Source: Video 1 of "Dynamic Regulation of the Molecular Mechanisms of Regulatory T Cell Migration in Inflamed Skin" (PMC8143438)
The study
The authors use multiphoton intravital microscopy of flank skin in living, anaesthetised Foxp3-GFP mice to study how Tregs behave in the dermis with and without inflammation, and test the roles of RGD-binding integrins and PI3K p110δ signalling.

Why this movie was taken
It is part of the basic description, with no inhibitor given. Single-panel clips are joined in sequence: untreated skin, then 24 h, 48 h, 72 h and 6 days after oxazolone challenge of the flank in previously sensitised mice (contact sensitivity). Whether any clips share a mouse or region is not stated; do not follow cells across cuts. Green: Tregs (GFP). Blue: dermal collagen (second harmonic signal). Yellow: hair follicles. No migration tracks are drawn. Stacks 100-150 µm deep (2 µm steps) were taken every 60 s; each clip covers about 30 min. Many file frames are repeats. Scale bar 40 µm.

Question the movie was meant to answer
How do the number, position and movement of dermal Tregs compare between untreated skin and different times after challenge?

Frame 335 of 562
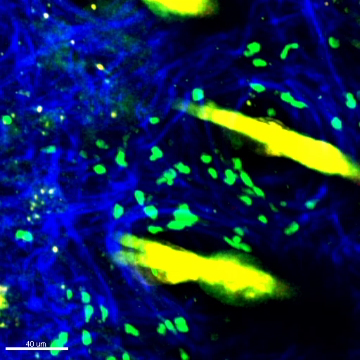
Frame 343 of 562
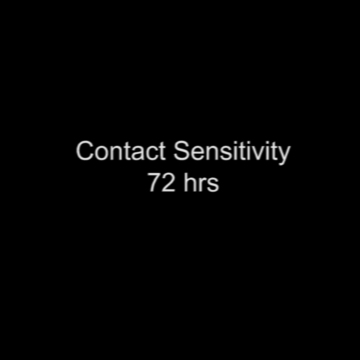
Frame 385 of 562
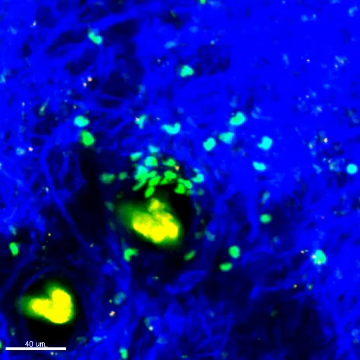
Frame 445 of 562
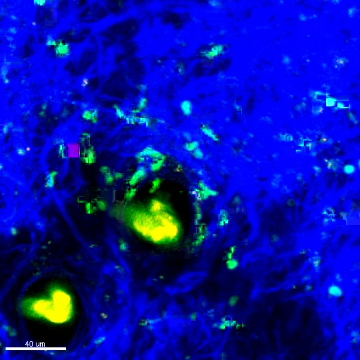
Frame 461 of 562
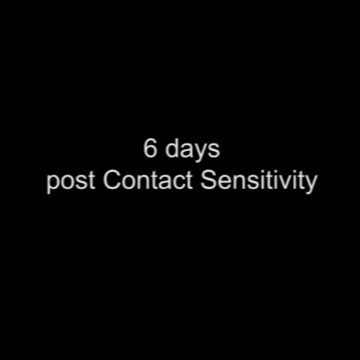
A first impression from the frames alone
The follicle-side crowd opens within one clip, as if many Tregs were released together. Frames: at 385 and 391 about 15-18 Tregs are packed in a patch; by 405 the patch is looser, and by 419-432 cells form an arc, some along the flanks and others out in the collagen. Several cells leave in different directions within a similar period. Inference: a shared local cue (chemokine source, antigen-presenting cell or adhesive niche) may have weakened, making the crowd a transient assembly rather than a stable niche. Imaging stress or depth drift is an alternative.

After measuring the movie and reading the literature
Treg crowd beside follicle loosens, then re-forms
In one movie of mouse skin three days after challenge, a tight crowd of regulatory T cells beside a hair follicle thins by about half over 16 minutes and then partly gathers again nearby, which fits cells wandering independently better than a shared release.

The cause of the loosening could not be tested: no chemokine, partner cell or laser dose was varied or imaged, the movie is a flat projection, and there is one crowd in one 72 h clip. What follows concerns movement only.

Three days after challenge, Tregs sit packed on one side of a hair follicle where the dark sleeve meets collagen. The reader saw this crowd open and suggested the cells were released together.

The opening is seen. Treg area within 18 um of the centre falls from 1269 to about 606 pixels in 16 steps while the ring 36-60 um away fills; the estimated core count drops from about 16 to 7-8 cells. Drift is at most half a pixel, collagen is unchanged and a stationary cell keeps its brightness outside a brief display haze.

The reader's account is incomplete. At frames 423-427 a new patch gathers on the upper left of the same sleeve and core area returns to about 80% before falling again. Refilling within minutes does not fit a cue that has gone.

Independent wandering explains most of the loss. A simulation from the first positions leaves 0.62-0.73 of the core; 0.50 was observed, unusual (P = 0.04) in one of four settings and not in three. As a positive control, the same detector and tracker were run on synthetic cells with a mild shared outward push: the core emptied to 0.29 and core cells showed 0.62 um/min outward, against 0.65 and 0.31 without a push. The real crowd gave 0.50 and 0.06 +- 0.20.

Some results cut the other way. The core emptied somewhat more than the average null and refilled more than its 95% point in all four settings. Total Treg area near the follicle swings from 2771 to about 2130 to 3198 pixels, so cells probably enter and leave in depth. The tracker missed exits. A test of neighbour directions failed its positive control and is not used.

Other crowds behave similarly: of four 48 h panels in Videos 3 and 4, two fell to about half or less and refilled, one dipped less, one stayed constant.

The paper already describes persistent clusters with Tregs moving into, within and out of them, citing this movie, and circles this cluster in Figure 1A. Collins and colleagues saw CD4 T cells swarm to one side of follicles, circle them and exchange. This is a real but ordinary fluctuation; shared release is not supported.

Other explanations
1. Shared cue lost, cells released together (about 5%). For: core halves, outer ring gains; loss at the low side of the null. Against: gradual loss; no outward speed in the core where a mild modelled release gives 0.62 um/min and leaves 0.29; refill within about 6 minutes of the trough. A very brief or partial release was not modelled.
2. Persistent attractive or adhesive niche along the sleeve, with shifting patches (about 10%; compatible with the main explanation). For: refill above null 95% in 4 of 4 settings, same sleeve. Against: one event, post hoc, area not conserved.
3. Drift, focus, bleaching, display (under 3%). Against: collagen, hair and a stationary cell stable. Vertical movement of cells in the projection is not excluded and probably contributes to the area swings.
4. Laser stress (under 3%). Against: cells keep moving and re-gather late. Untested by dose.
5. Regression to the mean after choosing a peak: part of the main explanation. In this clip forward decay is stronger than backward (0.53-0.59 against 0.84-0.87), which taken alone favours loosening over time; but the clip's highest density is near its start, so it is not independent evidence.

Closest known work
PMC8143438 (source, opened): same clip; clusters persist while Tregs move in, within and out. Differs only in not plotting density over time.
PMC4866325 (Collins 2016, nearest independent paper, opened): CD4 T cells around follicles 'either swarming to one side or they completely migrated around the follicular shaft', a proportion entering or exiting clusters during imaging, cluster cells confined but equally fast. Differs: HSV-specific conventional CD4 cells after infection, not Tregs in contact sensitivity.
What is left as new: only a density-over-time measurement of one Treg patch.
Not opened (search abstracts only): PMC5063845, PMC12759086.

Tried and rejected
Peak counts missed crowded cells (6 at frame 385 where about 15 are visible), so area and area-divided counts were used. Median nearest-neighbour distance was flat and noisy (6.1-11.9 um). The first cross-clip densest-disc test caught an autofluorescent corner at 48 h and was redone near follicles. Drawn tracks may contaminate the Video 3-4 masks. Mean-field walk replaced by discrete cells. Pair-direction test dropped after its positive control failed to separate release from wandering. Entry and exit counts dropped as incomplete.

